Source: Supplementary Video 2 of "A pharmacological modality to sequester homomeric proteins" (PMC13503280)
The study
The authors make molecules consisting of two protein-binding ligands joined by a linker, aimed at proteins that naturally form complexes of identical subunits, and test what these molecules do to their targets in vitro and in cells. One target is Keap1, a homodimeric protein that regulates the antioxidant factor Nrf2.

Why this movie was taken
To follow one such compound in living cells. U2OS cells were treated with EL256 (2.5 µM according to the related figure), which carries two copies of the Keap1 ligand bardoxolone and a BODIPY fluorophore; imaging began right after it was added. Green is the fluorescence of the compound itself; Keap1 is not labelled. LysoTracker red was also loaded, as a reference for cell position and focus, but is not shown. Single panel, lattice light-sheet microscope, 37 °C, one frame every 30 min; the printed clock (h:min:s) runs from 0:00:00 to 13:59:59. Scale bar 15 µm. Videos 1 to 3 share the same caption.

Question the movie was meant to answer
How does the compound's fluorescence in the cells change over time after it is added, and where is it found?

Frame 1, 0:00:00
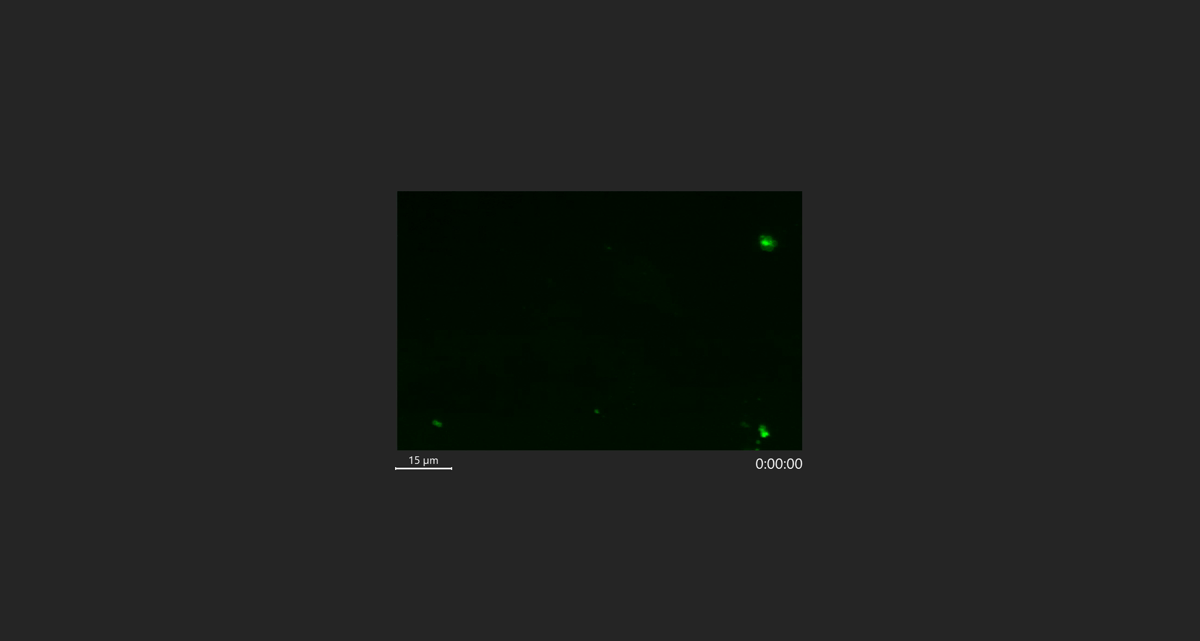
The system is a small group of U2OS osteosarcoma cells meeting a compound built to grip Keap1 at two points. Keap1 normally works as a homodimer: its BTB domains pair the subunits and dock the Cul3 ubiquitin ligase, while its two Kelch domains hold Nrf2 so that it is ubiquitinated and degraded. Electrophiles that modify Keap1 sensor cysteines stop this, and Nrf2 accumulates. Bardoxolone is such an electrophile, known from other work to react reversibly with Cys151 in the BTB domain. Because each dimer offers two such sites, EL256, with two bardoxolones, could occupy both sites of one dimer or bridge separate dimers into larger assemblies. The BODIPY reports where the compound is, not Keap1 itself or its activity.

At time zero the cells have accumulated almost no detectable compound: their interiors are so dim that neither outlines nor nuclei can be made out, as expected if EL256 has only just begun to cross the plasma membrane. The few bright specks and clusters, up to about 4 µm across, are probably compound that has precipitated or stuck to debris or cell surfaces, since this greasy molecule dissolves poorly in water; autofluorescent material is also possible. Without a visible cell boundary, they cannot be counted as intracellular Keap1 assemblies.

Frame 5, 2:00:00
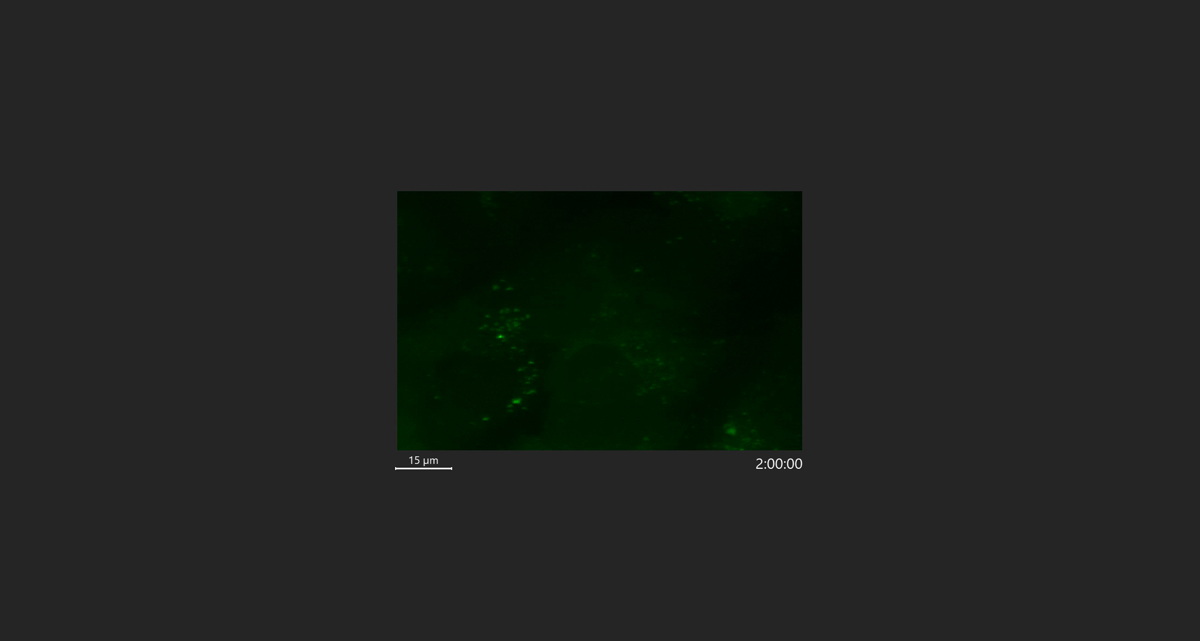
The cells are now taking up EL256 and concentrating part of it in small cytoplasmic compartments or assemblies. A weak diffuse signal makes the cell bodies faintly visible by 30 min, its steepest rise of the interval, which fits compound crossing the membrane and spreading through membranes and cytosol. Very faint puncta are already there at 30 min, in two cells, so uptake into discrete sites starts almost as early as the diffuse loading; they are clear by 1 h and brighten through 2 h. In one cell dozens, mostly about 1 µm across, curve around a dim oval that is probably its nucleus; its neighbour gathers a fainter group beside a similar rounded outline.

This perinuclear grouping suits late endosomes and lysosomes, where endocytosed or trapped compound would collect, but lipid droplets attract BODIPY dyes, and crosslinked Keap1 would also give puncta. Without the LysoTracker channel or labelled Keap1, these cannot be separated. The large early clusters behave differently: one drifts out of view and another dims, so they do not visibly give rise to the perinuclear puncta.

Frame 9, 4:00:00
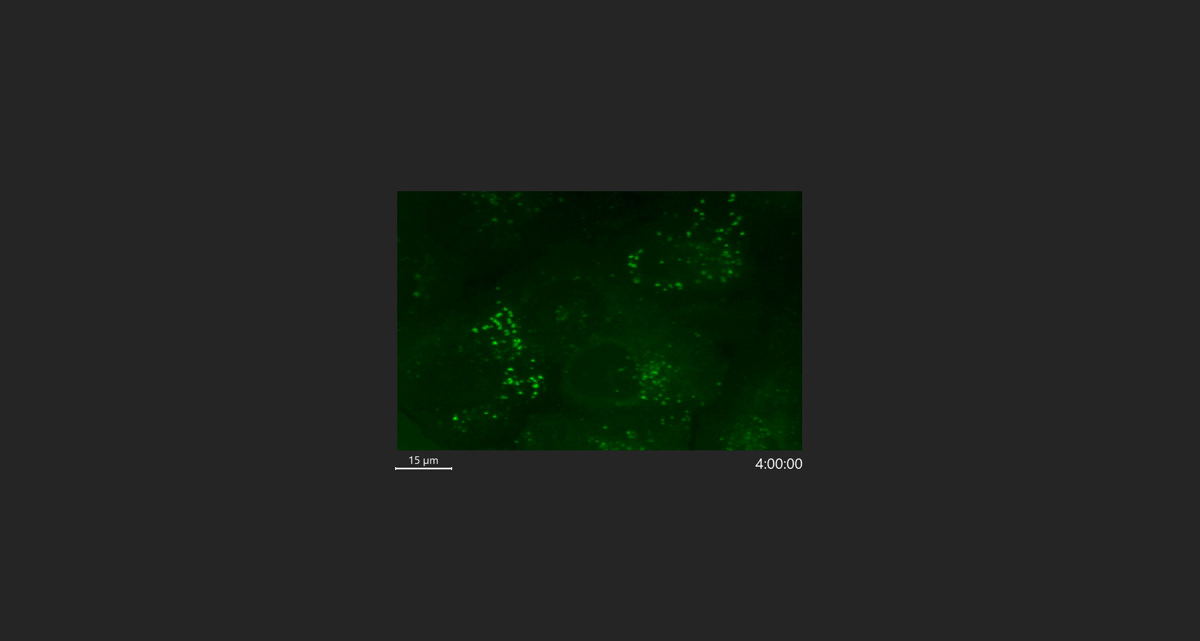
The cells keep loading EL256 into discrete cytoplasmic sites while the rest of the cell fills too. Puncta become brighter and more numerous in every cell whose interior can be seen; from 2:00 to 4:00 their summed signal nearly triples while the diffuse signal nearly doubles, so compound is still concentrated faster than it builds up elsewhere. Much of the increase comes as a step between 3:00 and 4:00. Companion movies of other fields show the same step at the same times, with sharper puncta and a brighter background, so part of it is probably a focus change rather than sudden uptake. One neighbour, at first barely in view, moves or spreads into the field and by 4:00 shows dozens of puncta, so this is a shared response, although cells differ in how much they hold.

The nuclei stay dimmer than the cytoplasm, though the signal over them rises as well, and in the central cell the puncta draw from a loose scatter into a compact group against one side of the nucleus. Dynein carries late endosomes and lysosomes toward the centrosome in this way, which favours vesicles slightly, but protein aggregates can also be gathered there. Keap1 is mainly cytoplasmic, so the dimmer nuclei fit target binding without proving it. The puncta stay separate and mostly about 1 µm across, with no clear fusion into larger bodies.

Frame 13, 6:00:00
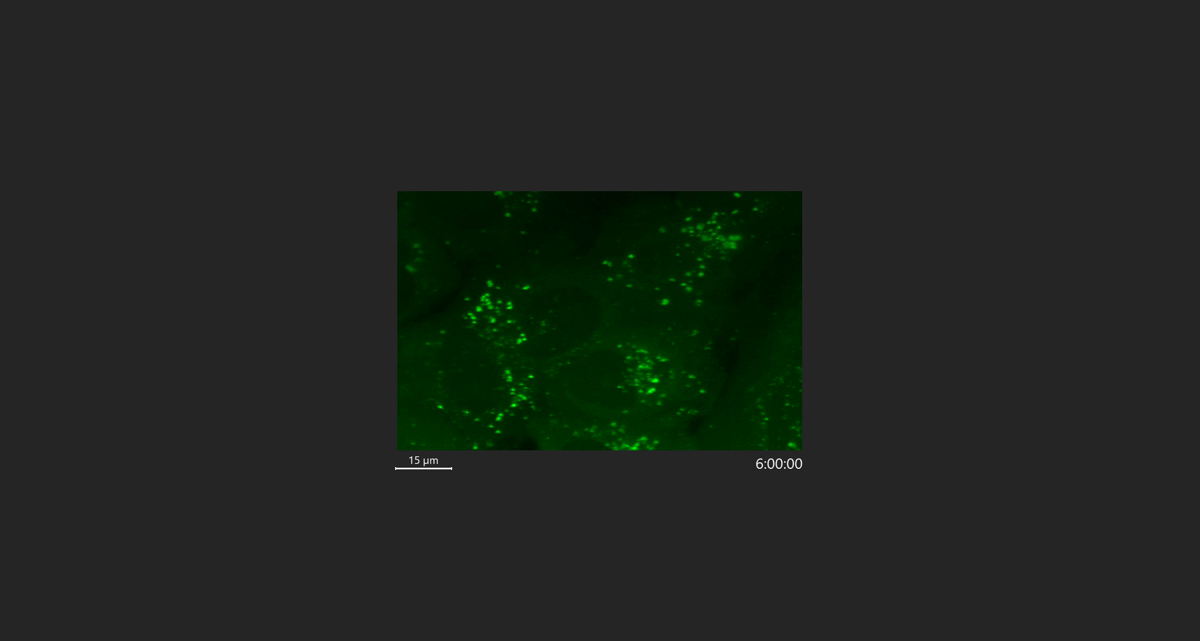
The cells go on taking up EL256, but more slowly than before 4:00, and without a shift in balance: the diffuse pool and the summed puncta signal each gain roughly a third to two fifths by 6:00. With more compound in the cytoplasm, nuclei stand out as dimmer ovals, including one in a cell just above the central one that was barely discernible earlier. Its puncta remain few and faint, so cells lying side by side still differ in how much they concentrate. The diffuse pool could be compound in ER and other membranes, or bound to soluble Keap1 or other proteins, since bardoxolone also has targets besides Keap1 (PMC7511954).

The puncta are also redistributed. In the upper cell, an arc around the nucleus loosens as many puncta gather into a dense group on one side, while the central cell keeps its juxtanuclear cluster. Such rearrangement within half-hour steps suits organelles moved along microtubules, though mobile protein assemblies remain possible. Puncta do not visibly coarsen. A large bright clump at 4:30 is gone by 5:00, so it was probably passing debris or precipitate.

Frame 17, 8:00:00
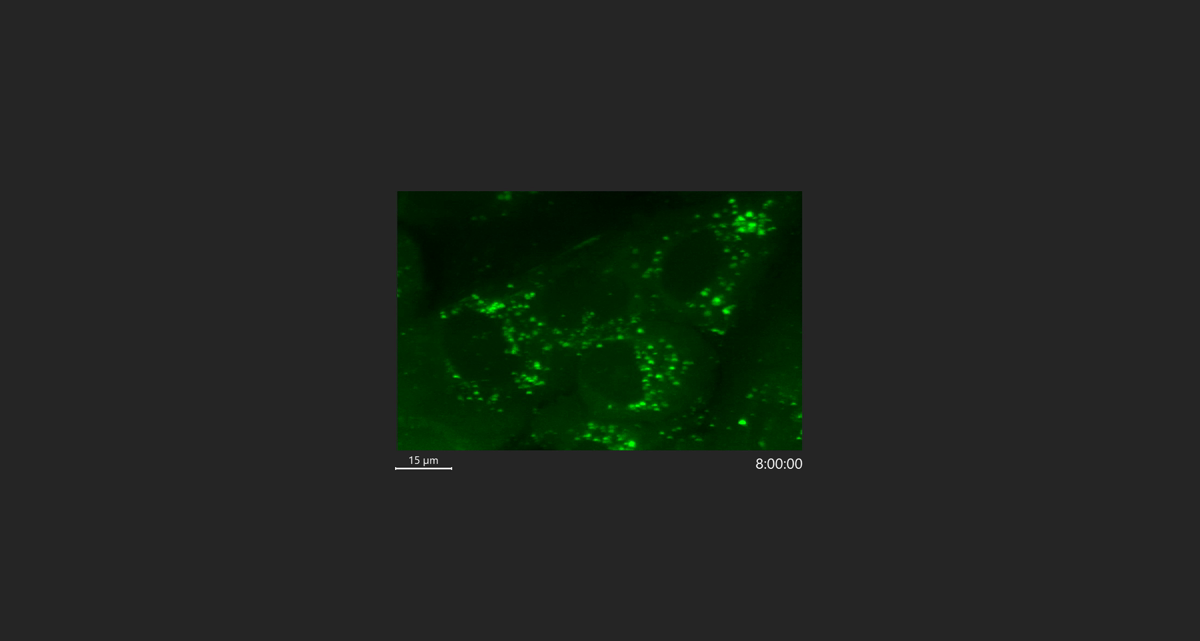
The cells concentrate EL256 further in puncta: these brighten, most clearly from 7:00 to 8:00, while the diffuse pool changes little. A few now reach about 2 µm, especially in the upper cell, so the earlier lack of coarsening no longer holds everywhere. Fusion of late endosomes or lysosomes, growth of compound-bound assemblies, or tight clustering below resolution could each explain this, and half-hour sampling catches no merger.

The nuclei remain dimmer than the cytoplasm, and puncta frame them more fully. In the upper cell they form groups at opposite ends of the nucleus; in the central cell they line one side. A sparse row between the poorly loaded cell's nucleus and the central one thickens into a band by 8:00. If it belongs to the poorly loaded cell, that cell is catching up, but the boundary is unclear. A thin streak about 13 µm long also appears from 7:30 along the poorly loaded cell's free edge, either compound in an elongated organelle or a folded cell margin. The redistribution around nuclei fits transported vesicles, yet does not exclude Keap1 assemblies.

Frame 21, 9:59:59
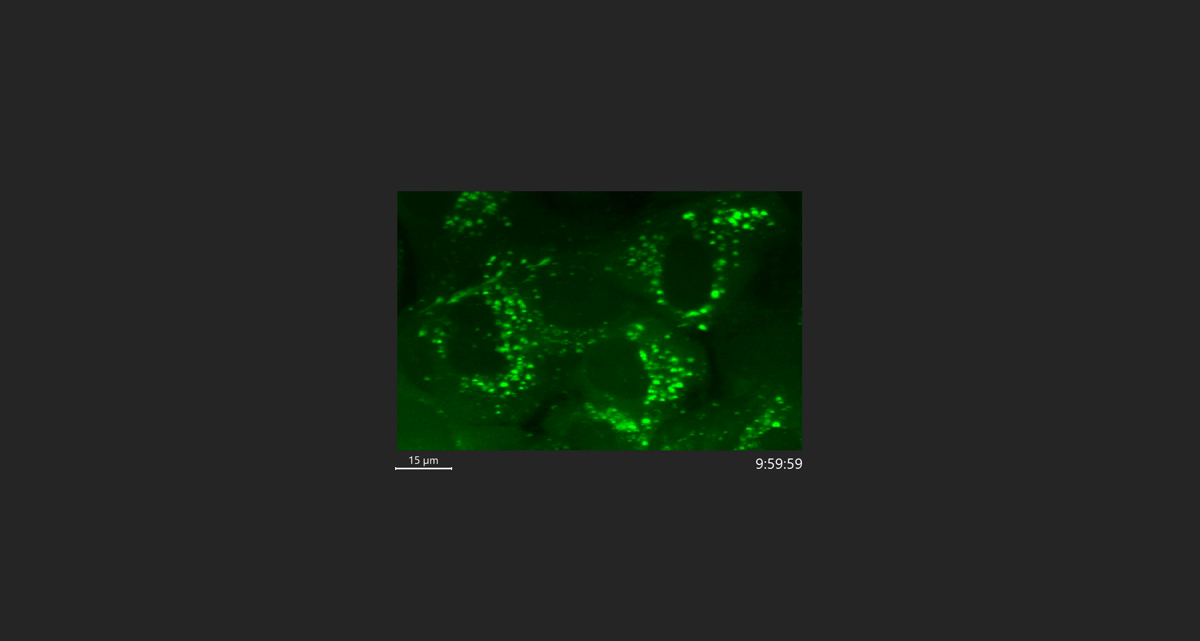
The cells keep concentrating EL256 in perinuclear puncta, which become brighter and somewhat larger through about 9:00 to 10:00, with a typical width still near 1.2 µm but about a fifth now wider than 1.5 µm. The diffuse pool rises much less, so compound is still being trapped or retained at these sites. In the upper cell they spread from two polar groups into a nearly complete ring around the nucleus; the central cell keeps its one-sided cluster, now denser. Rounded, separate bodies that enlarge while shifting around nuclei suit swelling or fusing late endosomes and lysosomes, but growing lipid droplets or Keap1 assemblies remain possible.

The band beside the poorly loaded cell does not keep strengthening: it links toward the left-hand cell by 9:30, then looks sparser, with puncta still small. This weakens the earlier suggestion that this cell was catching up. The streak on its free edge shortens and breaks into puncta, while a separate streak, about 20 µm long by 10:00, forms across the left-hand cell's edge beside its nucleus, perhaps compound in tubular organelles or along overlapping cell margins. Loaded cells at the margins come further into view, so cell migration continues and the cells show no obvious collapse.

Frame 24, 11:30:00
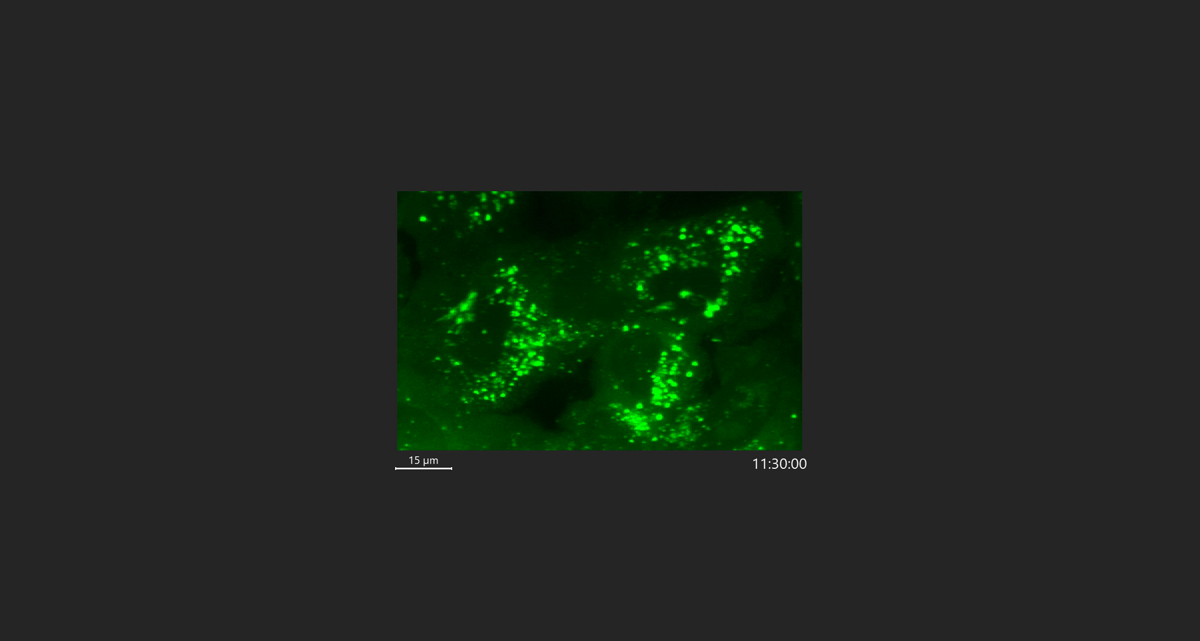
The cells continue to load EL256 mainly into puncta, which keep brightening through 11:30 at about the pace of the previous two hours; the diffuse pool rises more slowly and nuclei remain dimmer. The upper cell's largest bodies are still only about 2 µm across and typical puncta have not widened, so compound is mostly filling existing sites.

The cells are also changing shape, and the puncta move with them. A dark gap opens from 10:30 between the left-hand and central cells, reaching about 120 µm² by 11:30, probably as their edges pull apart during migration. The central cell's cluster narrows into a column along its nucleus. An adjoining cell, whose own nucleus is visible until about 11:00, moves toward it and brings a second dense cluster close to the foot of that column. In the upper cell, the nucleus reorients: its long axis turns through roughly a right angle between 10:30 and 11:30 while its dark outline narrows from about 12 to under 8 µm, with puncta closing in on both long sides. Nuclear rotation, squeezing, tilting or puncta passing over it could combine to do this.

The long streak at the left-hand cell's edge sheds puncta, then shortens and thickens beside the nucleus by 11:00, so it was not a stable tubule. The poorly loaded cell remains sparse, so its difference from its neighbours persists. Movement with cell shape favours organelles but still does not exclude Keap1 assemblies.

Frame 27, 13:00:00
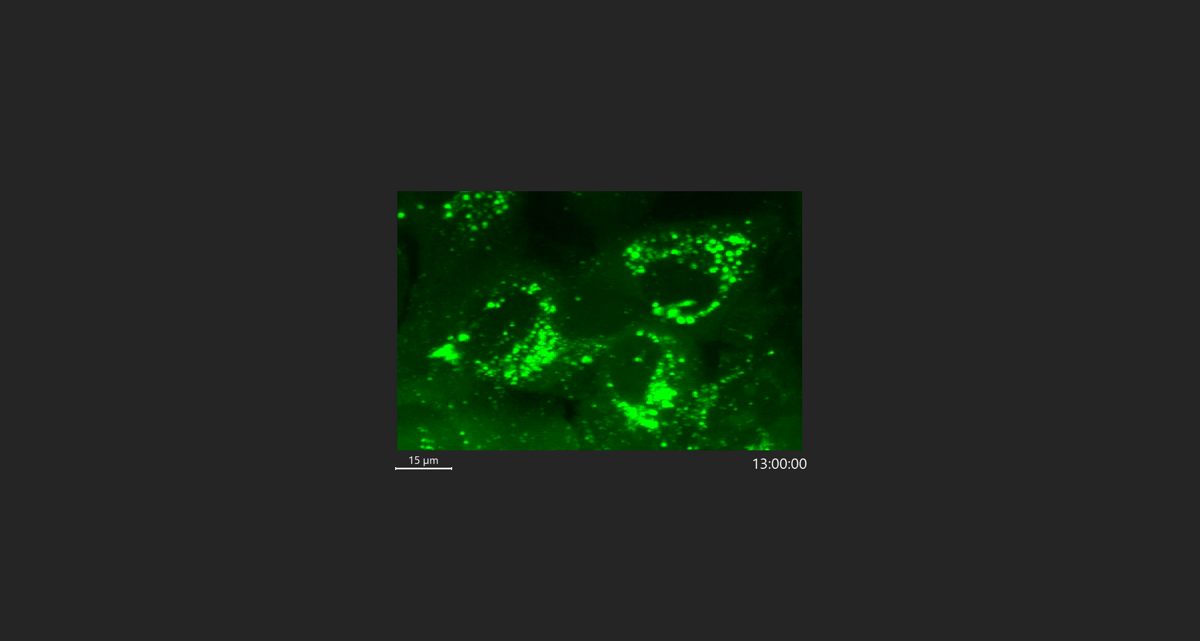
The cells are gathering EL256-loaded puncta into tighter perinuclear groups, so compound is now being redistributed as well as retained. In the central cell, the column condenses into a bright mass beside the nucleus by 12:30. The second mass that meets its foot most probably belongs to the adjoining cell, whose cluster was separate when its own nucleus was visible, so the two look joined because the cells press together or overlap. Crowding of separate bodies, fusion or assembly growth could produce each mass, and signal near the display limit makes the choices harder to separate. Elsewhere rounded bodies stay distinct, the largest isolated ones still roughly 2 µm across.

In the upper cell, the nuclear outline broadens again by 12:30, with puncta around most of its rim, but only partly, and its long axis stays in the new direction. Puncta passing over it or a tilt may explain the brief narrowing; the turn itself has lasted. The left-hand cell packs puncta along one side of its nucleus, while its thick group moves outward as a compact clump several micrometres long.

The dark gap shrinks almost shut by 13:00, so neighbouring edges spread again and the cells remain motile. The poorly loaded cell stays sparse. Coordinated packing around nuclei favours transported organelles such as lysosomes, without excluding Keap1 assemblies.

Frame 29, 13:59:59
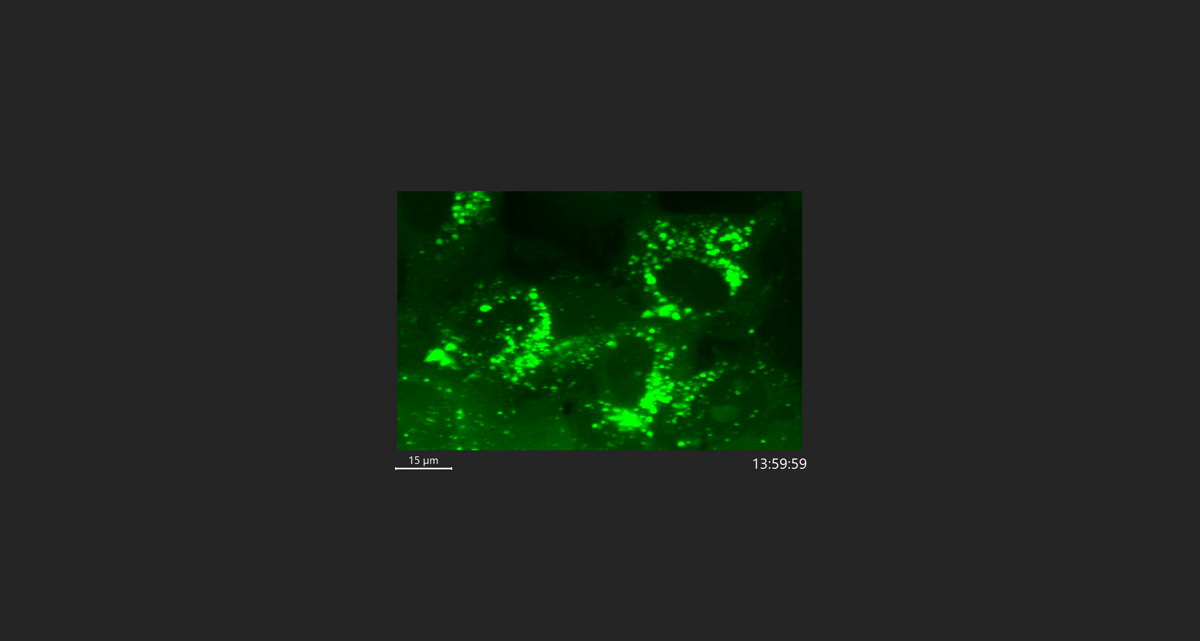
The cells end the movie holding EL256 in perinuclear puncta, with little further gain in brightness, though the brightest signal is at the display limit and could hide some. The puncta are still being rearranged. In the upper cell they loosen into a broad field beyond the nucleus while others hug its rim, so the tighter packing noted earlier is not a one-way process. The central cell and the cell adjoining it keep their dense masses, and the left-hand cell keeps its outlying clump.

A thin streak reaches from the left-hand cell toward the central one at 13:30, then gives way to a row of small puncta. This fits transient tubules or puncta moving along a track, and a rigid assembly less well. In another neighbour, two smooth, brighter bodies, the larger about 6 by 4 µm, lie inside a dim nucleus rimmed by puncta. Their shape and place suit nucleoli, so some compound, or a fluorescent product of it, probably enters the nucleus and binds there.

Over 14 h, compound enters within the first half hour, concentrates at cytoplasmic sites, and stays less abundant in nuclei, which are nevertheless brighter than the cell-free gaps; light from cytoplasm above and below may add to this. Late endosomes and lysosomes probably hold much of the compound, but proving that, or Keap1 binding, needs the LysoTracker channel and labelled Keap1.

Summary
Keap1 is a mainly cytoplasmic homodimer that directs Nrf2 to degradation. EL256 carries two bardoxolones, so it could occupy both sites of one dimer or bridge dimers into assemblies; its BODIPY shows where the compound is, not whether it does either. At 0:00 the cells hold almost no detectable compound, and the few bright clusters are probably precipitate or debris. A weak diffuse signal and very faint cytoplasmic puncta both appear by 0:30. From 2:00 to 4:00 the puncta signal nearly triples and the diffuse pool nearly doubles, partly in a step at 3:00 to 4:00 that other fields share and that is probably a focus change. Both then rise more slowly to 6:00. From about 7:00 to 11:30 the puncta brighten again while the diffuse pool lags, and some enlarge, gathering beside or around nuclei. After about 11:30 the visible gain slows, but puncta keep rearranging, forming dense masses in some cells while spreading out in another. The upper cell's nucleus turns through roughly a right angle between 10:30 and 11:30. The cells stay attached and motile, with no obvious collapse.

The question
The movie answers this partly. Compound fluorescence rises from almost nothing at 0:00 to many puncta at 4:00, brighter and larger ones at 8:00 and 11:30, and dense perinuclear groups at 13:59:59. The late gain looks small, but signal at the display limit prevents calling a plateau. The location is clear at the cell level: compound is mostly cytoplasmic, concentrated in puncta near nuclei, with a weaker diffuse pool. Nuclei are dimmer but not empty; their signal rises with the diffuse pool, and late in the movie one shows two brighter bodies that are probably nucleoli. The identity of the puncta is not shown. Late endosomes or lysosomes, lipid droplets and Keap1 assemblies all remain possible, because LysoTracker is not displayed and Keap1 is unlabelled.

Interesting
First, the cell between the left-hand and upper cells stays sparse from 4:00 to the end while its neighbours load heavily. It may differ in uptake, efflux, organelle content or Keap1 level, or lie partly out of focus. I am fairly sure of the difference, unsure of the cause. Whole-cell volumes with efflux inhibitors and Keap1 staining would test it.

Second, puncta regroup repeatedly around nuclei, and the upper cell's spread again by 13:59:59. Microtubule transport is a moderately confident guess. Imaging every few seconds, with and without nocodazole or dynein inhibition, would test it.

Third, puncta wider than 1.5 µm go from under a tenth at 6:00 to roughly a quarter by the end, although display saturation inflates the late widths. This could be organelle fusion or swelling, droplet growth, assembly growth or unresolved crowding, and I have low confidence in choosing. Keap1 can also join p62 bodies, on which autophagosomes form (PMC7782522), so Keap1 puncta and lysosomal puncta need not be exclusive. Tagged Keap1, p62, lysosome and lipid-droplet markers, FRAP, Keap1-knockout cells, and single-bardoxolone and BODIPY-only controls would separate these.

